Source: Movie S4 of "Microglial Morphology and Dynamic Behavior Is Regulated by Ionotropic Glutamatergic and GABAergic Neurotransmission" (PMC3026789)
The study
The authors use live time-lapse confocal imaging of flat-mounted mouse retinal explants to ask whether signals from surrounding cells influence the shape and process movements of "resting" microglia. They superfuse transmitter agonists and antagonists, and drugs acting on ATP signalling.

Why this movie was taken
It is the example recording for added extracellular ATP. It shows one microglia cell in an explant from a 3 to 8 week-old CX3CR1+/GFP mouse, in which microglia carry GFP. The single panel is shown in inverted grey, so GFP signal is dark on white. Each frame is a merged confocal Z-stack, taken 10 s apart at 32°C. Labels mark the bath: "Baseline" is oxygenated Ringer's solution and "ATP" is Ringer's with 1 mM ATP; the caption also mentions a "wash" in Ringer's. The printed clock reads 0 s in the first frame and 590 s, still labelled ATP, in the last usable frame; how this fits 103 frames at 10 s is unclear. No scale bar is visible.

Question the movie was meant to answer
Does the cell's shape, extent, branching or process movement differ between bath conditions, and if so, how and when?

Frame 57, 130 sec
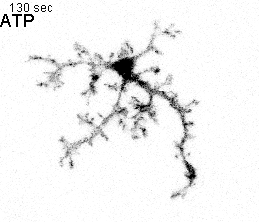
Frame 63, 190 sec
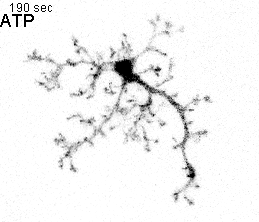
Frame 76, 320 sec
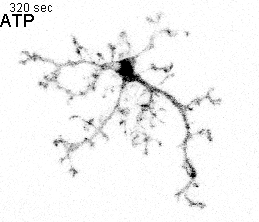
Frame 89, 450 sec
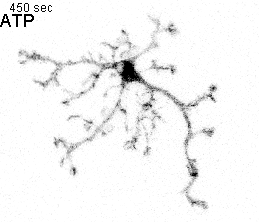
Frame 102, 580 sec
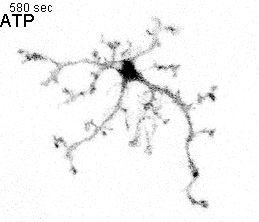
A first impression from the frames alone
The cell appears to pay for its new arbor from its own soma, with loss on one side only. Through baseline the soma is a stable dense wedge. Once outgrowth is under way, the side facing one main process empties to a pale web while the side facing the thickest process stays dense. The remaining body rounds up and stops shrinking at about the time the arbor is in balance. The swollen far end and the thickest shaft also lose density. Bleaching would not spare one side. A finite cytoplasm and membrane budget would explain both where the material came from and why growth stops (inference). Cell flattening or a volume change under ATP could also contribute.

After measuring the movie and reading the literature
Microglia's cell body shrinks as its branches spread
When ATP makes this retinal immune cell sprout branches, its bright cell body narrows from a wedge to a smaller block, but most loss on its left side comes after the branches have spread, so the movie does not show the body paying for the growth or setting its limit.

One GFP-filled retinal microglia cell sprouts within about two minutes of ATP. The first reader proposed that its soma pays for the new branches and that an exhausted supply ends growth. The decisive tests (unsaturated volumes, a membrane dye, blocked outgrowth) cannot be run here. The available one, timing, speaks against payment by the left side.

The soma change is real. A steady dense wedge becomes a compact block, with pale web where its left corner stood. Dense area ends at 0.64 of baseline, but area alone proves little: the soma is saturated, total signal falls 29%, and dimming baseline frames equally nearly reproduces the loss. Geometry says more. The left third falls to 101 grey levels where dimming predicts 174, while the right third stays above prediction. Bulb and shaft also lose signal.

The loss is not on one side. The upper and upper-right rim fades before the left, the lower-right rim is kept, and the dense body moves about 4 px right and 5 px down.

Hull expansion is half complete at frame 57 and 90% at 66; left loss is half complete at 67, and its rate peaks nine frames after that of the hull. The right rim and bulb do thin early enough to contribute. Shrinkage continues to frames 85-90, after the hull peaked at 75. Visible arbor area ends at 1.01 of baseline. The images are maximum projections, so where the cytoplasm went is untested.

Across movies, the soma is smaller in ATP in 3 of 3 cells, but in S5 the 13% loss may be dimming. It is larger in NBQX in 2 of 2. In S6 one cell goes 354, 397 with NBQX, 266 with ATP added, then 325 in wash as total signal keeps falling; bleaching cannot make a soma grow, although refocusing may contribute.

Counter-evidence is substantial. In S6 with ATP, soma and arbor are both below baseline. In S5 wash both fall. Short-interval correlations are near zero in the main movie and S5. S2 shrinks before its drug. I therefore claim opposite changes in four example cells, not a strict trade-off.

The paper pictures these somas in Figs 2A, 5A and 7 without plotting them. In Fig 5A the soma stays compact in wash although distal outgrowth has gone. The nearest opened work shows large soma with small arbor, and the reverse, across development; only the minutes-long, drug-driven form is left as new. The growth-limiting budget is not supported.

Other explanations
1. Bleaching, gain change or display clipping. For: 29% signal loss in ATP, and uniform 0.7 scaling nearly reproduces the area loss; S5 fits it. Against: total is flat for 41 baseline frames, loss is directional, S6 reverses. As a contributor 50%, as the whole story 15%. The dimming control was run on the main movie only.
2. Tilt, depth shift or sideways displacement. For: dense body moves 4-5 px and right-hand structures move; S6 looks grainier and another cell sharpens during ATP, hinting at refocus. Against: projections tolerate depth shifts inside the stack, left structures stay put, and the body narrows (24.7x21.9 to 20.8x15.0 px). 25% as main cause; not testable without the stacks.
3. Volume change or GFP dilution under ATP. Purine-linked swelling currents needed for process extension are published in microglia. No volume readout here; 15-20%.
4. Vacuole or engulfment at the left corner. A pale rounded gap shows in frames 68-90; no marker; 10%.
5. Finite budget that stops growth: timing is against it; 10-15%.
Rivals overlap and percentages do not sum to 100.

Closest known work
Nearest opened: PMC11735683 (passages). Infant primate microglia have large somas and small arbors, adolescent ones the reverse. Same inverse direction, but in fixed tissue over development; maternal separation raised both, against any fixed budget. What is left as new is the time scale (minutes), drug dependence and partial reversal in one live cell.
PMC3026789 (source, opened): same cells and drugs; arbor only in passages read.
PMC5783715 (passages): THIK-1 loss reduces ramification; the passages returned gave no soma-volume measurement.
PMC5482828 (passages): purine-linked swelling current needed for process extension; bears on the volume-change rival.
PMC12542960 (CLIC1) and PMC6916289 (P2Y13): search results only, not opened.
Retracted microglia having larger somas is established knowledge. Nine searches of openly licensed titles and abstracts gave no paper on soma-arbor exchange over minutes; a limited search.

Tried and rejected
Mass balance from summed intensity: rejected (maximum projection, saturated soma, 29% total loss). Soma area as sole evidence: rejected, dimming mimics it. Whole-movie rank correlation of soma with peripheral area: mixed, -0.95 S1, -0.52 main, -0.08 S6, +0.11 S3, +0.49 S2, +0.56 S5. In the main movie soma tracks total signal far better (0.93) than arbor, which favours a dimming contribution. 20-frame differences of soma and arbor: +0.09 main, +0.05 S5, -0.41 S2, -0.44 S6, -0.55 S3, -0.77 S1. So the inverse relation fails statistically in 2 of 3 ATP movies. Convex hull in S5 and S6 unusable because neighbours or debris enter the mask. Uniform stage drift: rejected. Drug-only onset: not general, S2 shrinks in baseline.

